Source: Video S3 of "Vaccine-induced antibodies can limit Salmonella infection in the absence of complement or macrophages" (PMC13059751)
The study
The authors vaccinate mice with outer membrane vesicles (OMV) from Salmonella Typhimurium (STm), challenge them with live bacteria, and ask how antibodies, complement and phagocytic cells each take part in the response to infection.

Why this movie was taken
It is the non-immunized liver recording in a set of intravital movies of spleen and liver from non-immunized and OMV-immunized mice. A male C57BL/6 mouse was anaesthetised, the liver exposed, and imaged on an inverted Leica SP8 microscope. About 10^7 CFU of GFP-expressing STm were injected intravenously at time zero. Green = STm; blue = F4/80 (macrophage marker) and red = Ly6G (neutrophil marker), both labelled by antibodies injected intravenously 30 min before imaging. Single panel, 120 frames, about 5 s apart judging from the printed clock, which runs from 0 to 9 min 50 s. Scale bar 74.3 µm.

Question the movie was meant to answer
In the liver of a non-immunized mouse, where are the bacteria during the first ten minutes after injection, how do they move, and what is their relation to F4/80+ and Ly6G+ cells?

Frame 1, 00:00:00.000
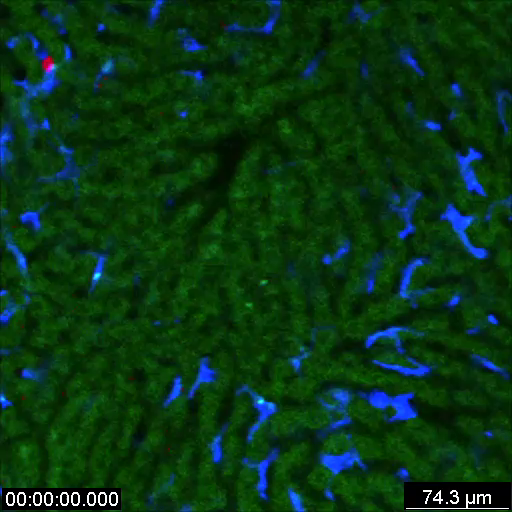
The liver is filtering portal and arterial blood through sinusoids, narrow channels between plates of hepatocytes. The hepatocytes are unlabelled and visible through a diffuse glow in the GFP channel, most likely autofluorescence, so only compact bright spots can be read as bacteria. The sinusoids appear as dark lanes, many converging on a wider dark vessel. F4/80+ cells are sparse around it and denser farther out, so it is probably a central vein, since Kupffer cells are known to concentrate periportally.

The F4/80+ cells have the branched, elongated shapes of Kupffer cells lying along sinusoids, where their processes meet passing blood. From other work, these macrophages catch circulating bacteria within minutes, using complement receptors such as CRIg as well as scavenger receptors and antibody. This mouse lacks OMV-induced antibody, so the movie probes what capture is possible with innate recognition, complement and any natural antibody.

At time zero the system is near baseline. One Ly6G+ neutrophil is clear, touching an F4/80+ cell. A few bright GFP-channel spots overlap F4/80+ cells, and two small ones lie apart from them near the middle of the field. These may be the first arriving STm or pre-existing autofluorescence; whether new spots appear, move or stay put will help distinguish them.

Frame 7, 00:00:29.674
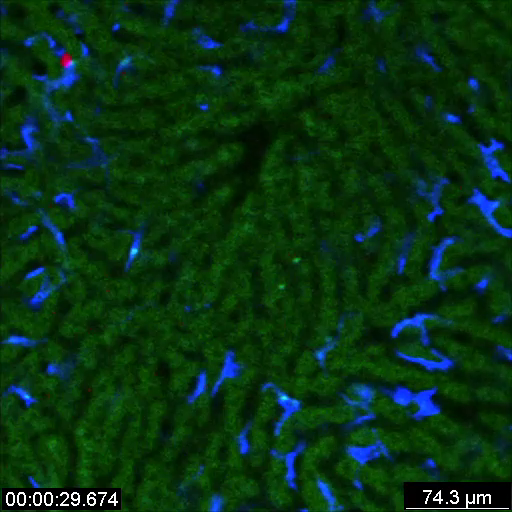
Over the first half minute no clear wave of bacteria reaches this part of the liver. The compact GFP-channel spots keep their places relative to the macrophages and hepatocyte plates as the whole tissue shifts, so they are held in place. Those overlapping F4/80+ cells, and the pair apart from them, were already there at time zero, which favours autofluorescence somewhat, although very early capture remains possible. Bacteria carried in fast sinusoidal blood could also pass unseen between frames 5 s apart.

The Kupffer cells keep their shapes, as expected of sessile cells anchored in the sinusoids. The Ly6G+ neutrophil stays against its F4/80+ neighbour, with a bright spot at their contact, so it is adherent. Another Ly6G+ cell appears far from it at about 10 s; one lies roughly 20 µm away at 15 s and is gone by 20 s. If it is the same cell, about 4 µm/s is too fast for crawling and suggests rolling or slow passage in blood.

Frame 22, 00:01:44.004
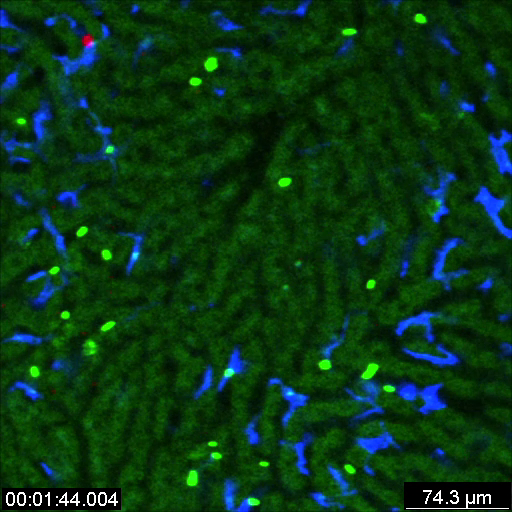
The injected STm have reached the liver. Compact GFP spots, far brighter than the earlier ones, appear by about 40 s and grow from a handful to nearly thirty. The dim earlier spots stay put and unchanged, so they were most likely autofluorescence.

Two behaviours separate. Most STm pass through, appearing in one sampled frame and gone by the next, including some in and beside the probable central vein, so much of the inoculum crosses the sinusoids uncaptured. Others are arrested: an elongated one beside an F4/80+ cell has held its place since about 49 s, and another with no F4/80+ cell at its position since about 54 s. Two others have stayed for 25–35 s.

Only about a quarter overlap Kupffer cells, somewhat more than chance would give. STm held elsewhere may be on sinusoidal endothelium, wedged in narrow channels, or touching macrophage processes outside the optical section. Even a typical spot is about 8 µm across, larger than a single bacterium, and its signal is saturated, so spread alone may enlarge it and spots cannot be counted as cells.

The first neutrophil stays adherent. Two other Ly6G+ cells show for a single frame each, at 0:44 and 1:14, so neutrophils are passing in blood without stopping.

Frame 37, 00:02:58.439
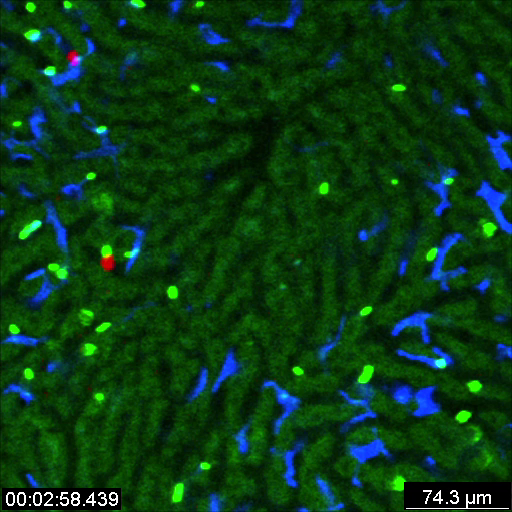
The sinusoids are now retaining STm while others still stream through. GFP spots rise from nearly thirty to about 40, and those that persist lie mostly in the macrophage-rich areas; two near the probable central vein at 2:09 are gone by 2:19.

Kupffer cells seem to be joining in. One F4/80+ cell has kept a spot at its tip since about 2:38, and another has held one for a similar time. But two macrophages that overlapped spots in several frames no longer do, so contact may be reversible, as expected if binding precedes engulfment; a shift out of the optical section could look the same. Elsewhere, the elongated STm and several others stay arrested, some with no visible F4/80+ contact.

Another Ly6G+ neutrophil appears only in the last frame, touching a GFP spot already held at that site since at least 1:44. The bacterium was therefore arrested first. Whether the neutrophil is adhering or merely passing needs later frames.

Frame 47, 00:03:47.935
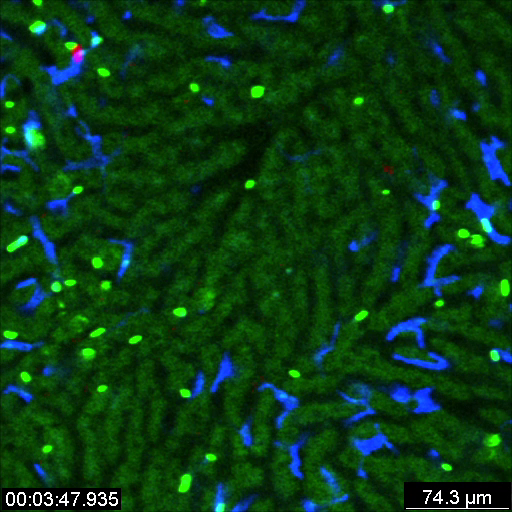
Retention now looks like continual turnover with a slight net gain: new STm arrest while others are lost, and the total edges up into the mid-40s. Kupffer cells account for some of the gains: one has held a spot on its edge since about 3:23, and the earlier tip contact persists. At another, a broad GFP signal overlapping F4/80 appeared by 3:13 and has stayed, probably a captured clump, although a phagocyte already carrying bacteria could have lodged there. Overlap does not prove engulfment.

The passing neutrophil was only pausing: it left between 3:08 and 3:13, and its bacterium stayed behind, as did an STm that had overlapped its other side. The resident neutrophil remains adherent, with an STm held beside it since about 3:03, so contact there may come from bacterial delivery rather than neutrophil pursuit.

Arrest away from macrophages can be temporary. A large STm spot held until 3:23 was gone by 3:33, yet another vanished for about 25 s and reappeared in place, so focus shifts may mimic some losses.

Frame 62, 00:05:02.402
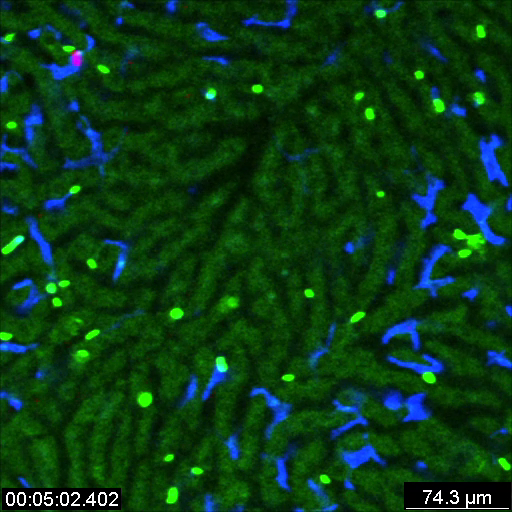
Capture and loss of STm now roughly balance, with the total in the mid-40s, but the Kupffer cells holding them change. Three F4/80+ cells gain contacts: one has an STm at its end since about 4:27, and two others, one since about 4:22 and one since 4:32, have kept theirs. Two others no longer overlap theirs, including one that had held a large STm for about three minutes. The tip contact from about 2:38 persists, so some binding is durable, though engulfment is still unproven.

The broad GFP signal I called a probable captured clump is gone by 4:12 while its F4/80+ cell remains, so a passing clump or bacteria-laden phagocyte, or a focus shift, now fits better.

Beside another Kupffer cell, two STm spots become an irregular cluster of at least three by about 4:37, and it lasts. One arrested bacterium may obstruct the sinusoid or offer a sticky site, perhaps with complement or platelets, neither labelled here.

The resident neutrophil is not fixed. Its overlap with F4/80 grows from about half of its area to about nine-tenths, so it is probably crawling slowly onto its macrophage, keeping the neighbouring STm close. Another Ly6G+ cell passes in one frame at 4:32, and no others gather.

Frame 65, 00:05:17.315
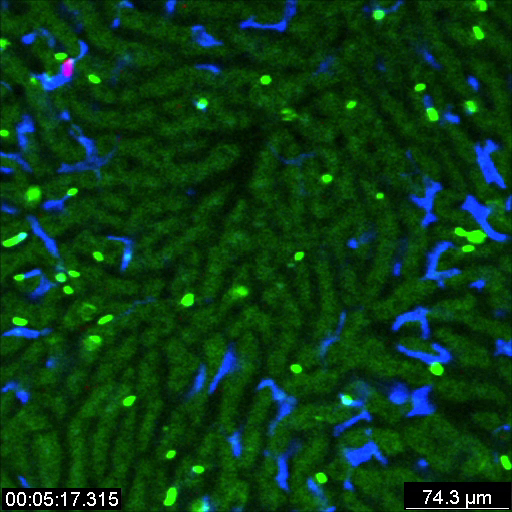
Kupffer-cell contact remains dynamic, with STm still gained and lost within single 5 s sampling steps. An STm overlapping the end of one F4/80+ cell at 5:02 is gone by 5:07 while the macrophage stays, and another touches a different F4/80+ cell only at 5:07. A third macrophage gains one by 5:12 and still has it. Some contacts are probably weak tethers that flow breaks; others may become firmer binding. The older tip contact and the cluster persist.

Arrest away from macrophages can also be loose. An elongated STm with no F4/80+ overlap appears in a different orientation at 5:07 and is gone by 5:12, as expected if it pivoted on a weak attachment, although a replacement is possible. A broad GFP signal has been held since 5:07 near, but not on, the tip-contact macrophage.

Single-frame STm still appear near the probable central vein, so some bacteria still escape capture. The resident neutrophil and its STm stay put; no others gather.

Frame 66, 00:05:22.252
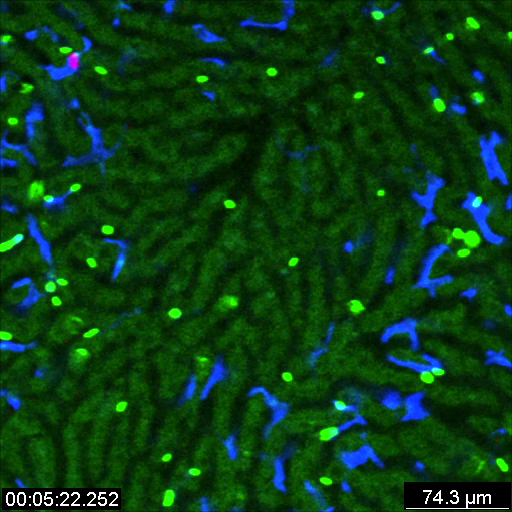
Kupffer cells are meeting several STm at once, and some now touch a second one. The macrophage with the long-lasting tip contact also has an STm at its opposite end. Another F4/80+ cell gains a spot right beside the one it already held, and a third, next to the persistent cluster, now has one overlapping its body. A large elongated GFP signal also appears at the end of a previously unoccupied F4/80+ process, perhaps a clump or several STm lodged together. An occupied Kupffer cell can therefore still meet more bacteria; whether it keeps them needs later frames.

Contacts are also lost: two other F4/80+ cells no longer overlap their STm, although the tissue has shifted and a small focus change could hide or reveal some contacts.

Away from F4/80+ cells, new STm appear, including one beside the probable central vein, while the older cluster holds. The resident neutrophil and its STm stay together, and no others gather.

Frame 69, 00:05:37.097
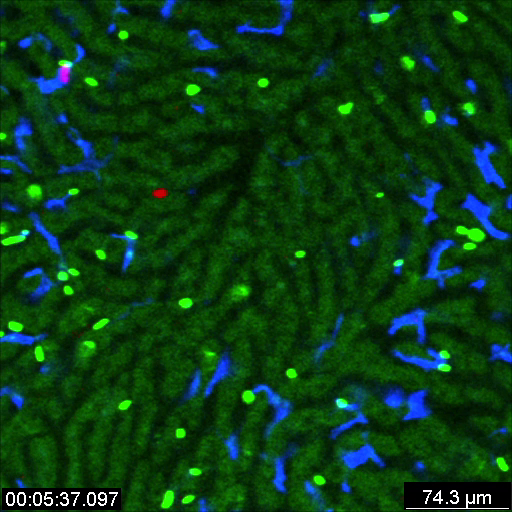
A Ly6G+ neutrophil is travelling through the sinusoids. It appears at 5:32 beside the STm on the long-lasting macrophage tip and, if it is the same cell, lies about 50 µm nearer the probable central vein at 5:37. That is roughly 10 µm/s, too fast for crawling, so it is probably rolling or carried in slow flow, in the expected direction of blood drainage. The STm stays on the macrophage, so near contact alone does not bring neutrophil arrest or bacterial pickup.

Most second contacts on Kupffer cells prove brief. The tip-contact macrophage loses its opposite STm by about 5:32, the spot overlapping the body next to the cluster is gone by 5:27, and the large elongated signal by 5:32. One macrophage keeps both its STm, and others gain contacts by 5:37. Flow probably breaks weak attachments, though focus shifts may contribute.

The cluster persists, and the resident neutrophil stays adherent, with its STm now touching it.

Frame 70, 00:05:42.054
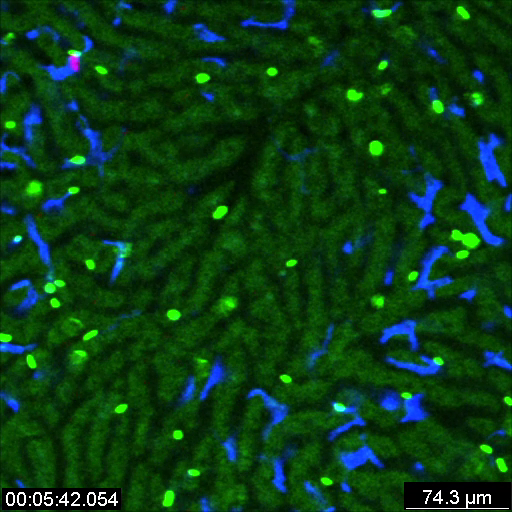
Kupffer cells are still exchanging STm with the passing blood, and a second contact again proves less durable than the first. The macrophage noted as keeping two STm has lost one by 5:42, while another near the probable central vein also loses its own. In return, a branched F4/80+ cell gains an STm on one process, and two others have new spots at their edges. The long-lasting tip contact and the cluster persist.

At one Kupffer cell's bend, the compact STm gives way to a broad, patchy GFP signal. Engulfment with breakdown is tempting, but 5 s is very short for that; displacement, replacement or defocus as the tissue distorts is likelier.

The travelling Ly6G+ neutrophil has left the field or optical plane, which supports transit rather than adhesion. A large STm newly appears near the probable central vein, so some bacteria probably still get past the macrophages. The resident neutrophil and its STm remain together, and no others gather.

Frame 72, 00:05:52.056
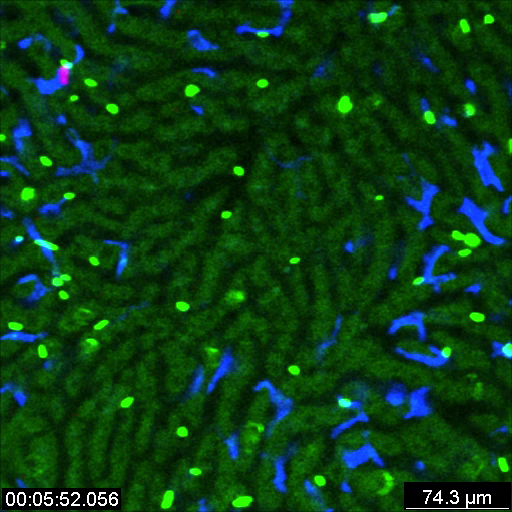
Kupffer cells keep sampling passing STm, but most new contacts last only one or two frames. The branched F4/80+ cell has lost its STm by 5:47, as has a macrophage nearer the cluster side. By 5:52 an elongated STm lies across a long F4/80+ cell, another sits on an arched one, and a large signal overlaps a third. Older contacts are steadier: the long-lasting tip contact and the cluster persist.

At the bent Kupffer cell, the broad patchy GFP signal is gone by 5:47 while the macrophage remains, which further weakens the engulfment-and-breakdown reading. Similar irregular signals appear away from F4/80+ cells by 5:52, so they are more likely bacteria moving during the scan or slightly out of focus.

The large STm near the probable central vein is gone by 5:47, and two others appear in or beside that vessel at 5:52, consistent with continuing escape from capture. The resident neutrophil keeps its STm, and no others gather.

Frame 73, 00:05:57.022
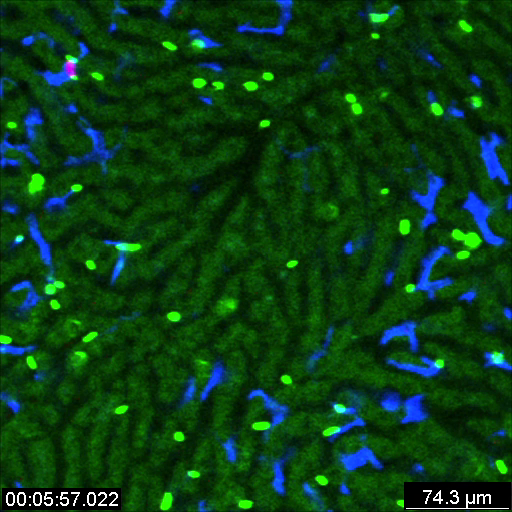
Kupffer cells again swap brief contacts while keeping older ones. The elongated STm across the long F4/80+ cell and the one on the arched cell are both gone after about 5 s, so these were probably bacteria passing in flow or weakly tethered. New STm now overlap three other F4/80+ cells, including an elongated one at the bend of a hook-shaped macrophage, while the large signal noted on a third cell persists, as do the long-lasting tip contact and the cluster.

Away from F4/80+ cells, a large GFP spot gives way to two touching spots at nearly the same tissue position, and another becomes two-lobed. Some of the oversized signals are therefore probably small groups of STm, although replacement by new arrivals is possible.

Both STm in or beside the probable central vein are gone and another appears nearby, consistent with continuing escape. The resident neutrophil keeps its STm and may have gained a small second one on its opposite side; no others gather.

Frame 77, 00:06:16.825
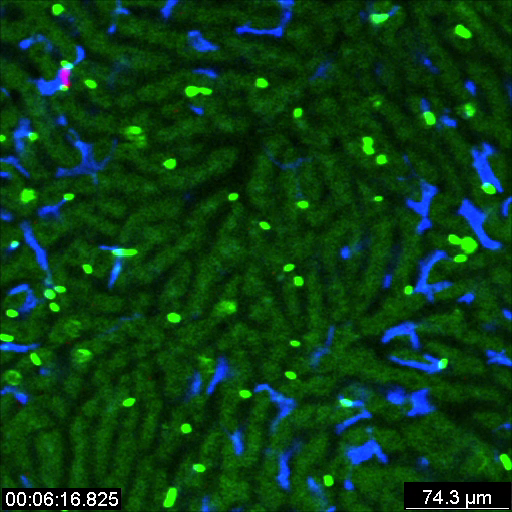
STm may let go and catch again farther along a channel. The pair touching each other away from F4/80+ cells, sometimes resolved as one spot, holds its site until 6:11. By 6:16 it is gone, and a two-lobed signal lies about 29 µm away, beside an STm that stopped there by 6:06. If it is the same pair, it detached together, which supports a small clump. The shared stopping place suggests a narrow or sticky sinusoid. The step leads away from the probable central vein, however, opposite to the expected drainage, so replacement by new arrivals is about as likely unless that channel drains elsewhere.

Kupffer cells lose several recent contacts by 6:01, but the STm on the hook-shaped cell, the tip contact and the cluster endure. One macrophage gains an STm at its end only at 6:16.

Near the probable central vein, one STm seems to shift about 8 µm, then 2–5 µm per frame toward the vessel, perhaps dragging along the wall. New spots at 6:16 suggest continuing escape.

The resident neutrophil has kept STm on both sides throughout, so its second contact is real; no others gather.

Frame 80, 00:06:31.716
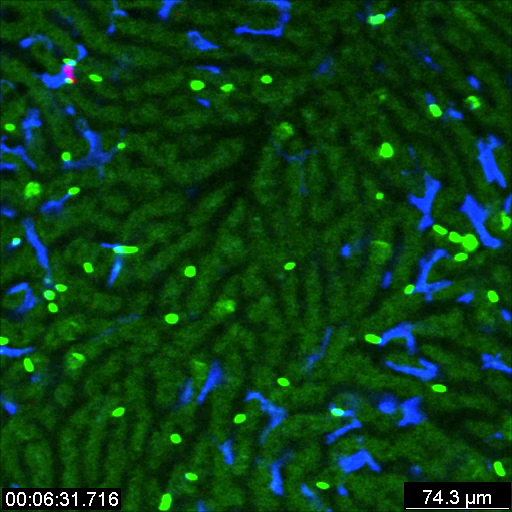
A weakly held STm wobbles beside a firmly arrested one rather than travelling steadily. Away from F4/80+ cells, one of two STm signals separates from its partner by about 12 µm in 15 s, roughly 0.8 µm/s, while the partner stays with the tissue. But the gap had already opened to about 21 µm by 6:06 and closed to about 10 µm by 6:16 before reopening, and the loose signal changes shape from frame to frame. That fits a tethered bacterium or clump shifting to and fro as flow and wall contacts change, or successive arrivals, better than creeping in one direction.

Kupffer-cell capture also remains reversible. A V-shaped macrophage loses its STm between 6:21 and 6:26, as another stops roughly 15 µm away; this may be the same bacterium re-caught. The elongated STm at the hook-shaped cell's bend, in contrast, stays. By 6:31 the branched macrophage has STm at two processes, and an arched one gains an elongated STm at its end.

The persistent cluster gains a neighbour by 6:31. The recently relocated two-lobed signal is gone by 6:21, while the STm beside it looks larger, so they may have joined. Spots around the probable vein largely clear by 6:26. The resident neutrophil keeps both STm; no others gather.

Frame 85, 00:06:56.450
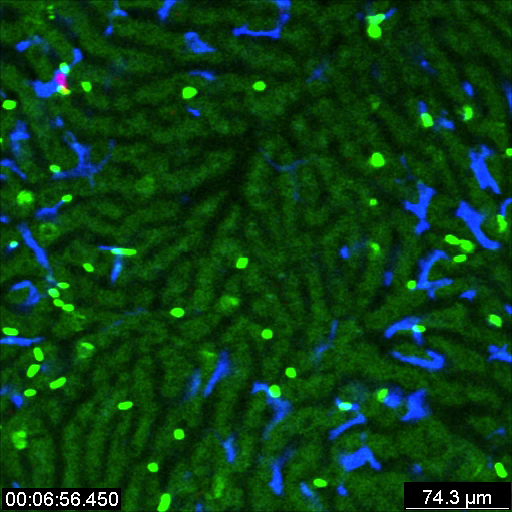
Kupffer cells continue to catch and lose STm, while the number of GFP spots has climbed into the mid-50s, so arrest slightly outpaces loss. The arched macrophage shows the exchange best: STm lies at one end at 6:31, on its opposite limb at 6:36 and at that limb's tip at 6:41. It is bare at 6:46, then carries STm at its bend from 6:51. One bacterium may have slid along the cell before letting go, although successive arrivals fit as well. Another F4/80+ cell has kept an STm since 6:36, while the branched one has lost its second.

Clusters also turn over. The persistent one loses its new neighbour by 6:36; its largest lobe looks ragged at 6:41 and is much reduced by 6:46, so bacteria were probably shed, although defocus could contribute. In a macrophage-rich area far from the vein, STm accumulates from one to about four.

The wobbling STm is gone by 6:36, its partner still arrested. Another appears to move toward the probable central vein at 2–3 µm/s between 6:41 and 6:51, if it is a single bacterium. The resident neutrophil keeps both STm; no others gather.

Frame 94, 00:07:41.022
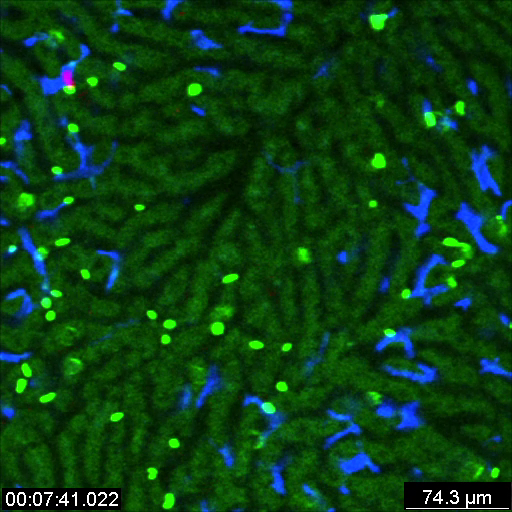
The sinusoids are again retaining STm beyond the F4/80+ cells, while Kupffer cells keep some catches and lose others. Between the macrophage-rich zone and the probable central vein, about four STm join others already arrested there. At least two of them hold from 7:36 to 7:41, probably on the sinusoidal wall or in a narrow channel, as no F4/80+ cell lies at their sites.

One Kupffer cell holds an STm at its bend throughout, with another arrested beside it, so some binding outlasts many brief contacts. The elongated STm held at the hook-shaped macrophage since 5:57 is gone by 7:26, after almost a minute and a half. Between 7:11 and 7:16, another macrophage loses an STm it had held for two minutes, and the spot on the arched cell shifts about 15 µm, then stays. Both cells' outlines change in the same step, so a focus shift may explain part of this, rather than detachment or sliding.

The chain of about four STm is down to three. The resident neutrophil keeps one STm, but its second is no longer clear by 7:36; no others gather.

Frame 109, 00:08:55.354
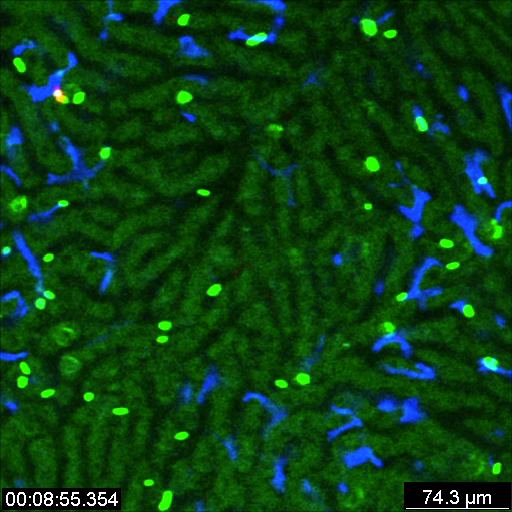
Kupffer cells show both lasting and temporary binding, as STm keep dispersing and arriving. An angular F4/80+ cell holds an STm at its end throughout. The arched macrophage keeps the one at its bend until 8:25 but has lost it by 8:30, so more than a minute of contact is no proof of engulfment. At another F4/80+ cell, though, an STm held since 4:32 is increasingly covered by F4/80, from about a tenth of its area at 8:00 to four-tenths by 8:55. The macrophage may be spreading over it, an early step of engulfment, although a focus shift could add to this.

Between the macrophage-rich zone and the probable central vein, several STm are lost between 8:05 and 8:30, while one closely spaced pair stays. Nearby, an STm with no F4/80 creeps at least 10 µm away from the probable vein. Such slow travel against expected flow suggests transport on or in an unlabelled crawling cell: patrolling monocytes move at roughly 9–17 µm/min in microvessels, with or against flow (PMC5742122). The persistent cluster loses its ragged part after 8:45, leaving two compact STm.

An STm overlaps Ly6G from about 7:56, where the resident neutrophil meets its macrophage, and a second overlaps it by 8:50. Uptake is possible, but so is vertical overlap. No others gather.

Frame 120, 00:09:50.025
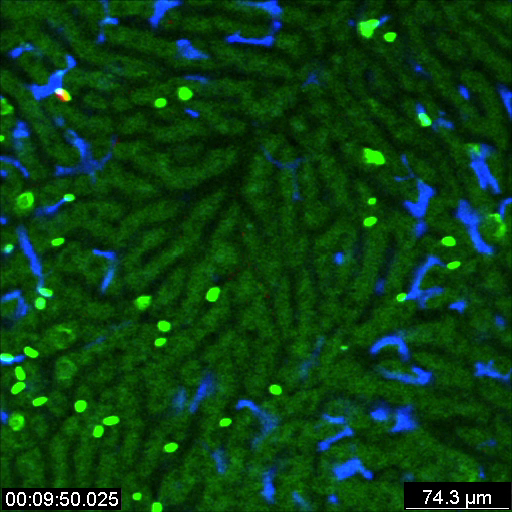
Near ten minutes, the liver sinusoids still hold STm without clearing them. About three quarters of the visible STm lie at sites occupied for 30 s or more, and over half for two minutes or more, while others are still exchanged with the blood. Four or more F4/80+ cells that carried STm at 8:55 are bare by 9:50, including the arched and small ones. A short process keeps its STm throughout, and the angular cell still has one at its end. The STm that F4/80 was covering is now nearly half covered, and the one on the short process about a third, which fits slow spreading of macrophage membrane over bound bacteria; internalization is not shown.

Away from F4/80+ cells, the closely spaced pair stays arrested, the creeping STm has come to rest, and another STm settles among several by 9:05 and remains. Single STm still appear near the probable central vein.

The resident neutrophil keeps one STm at its junction with the macrophage in every frame. A second overlapping STm is absent from 9:00 to 9:35, then present by 9:40, so that contact is reversible or replaced, while the first is firm and could be surface-bound or taken up. No others gather. Without OMV-induced antibody, most encounters are brief, yet a minority of STm stay held; killing is unproven.

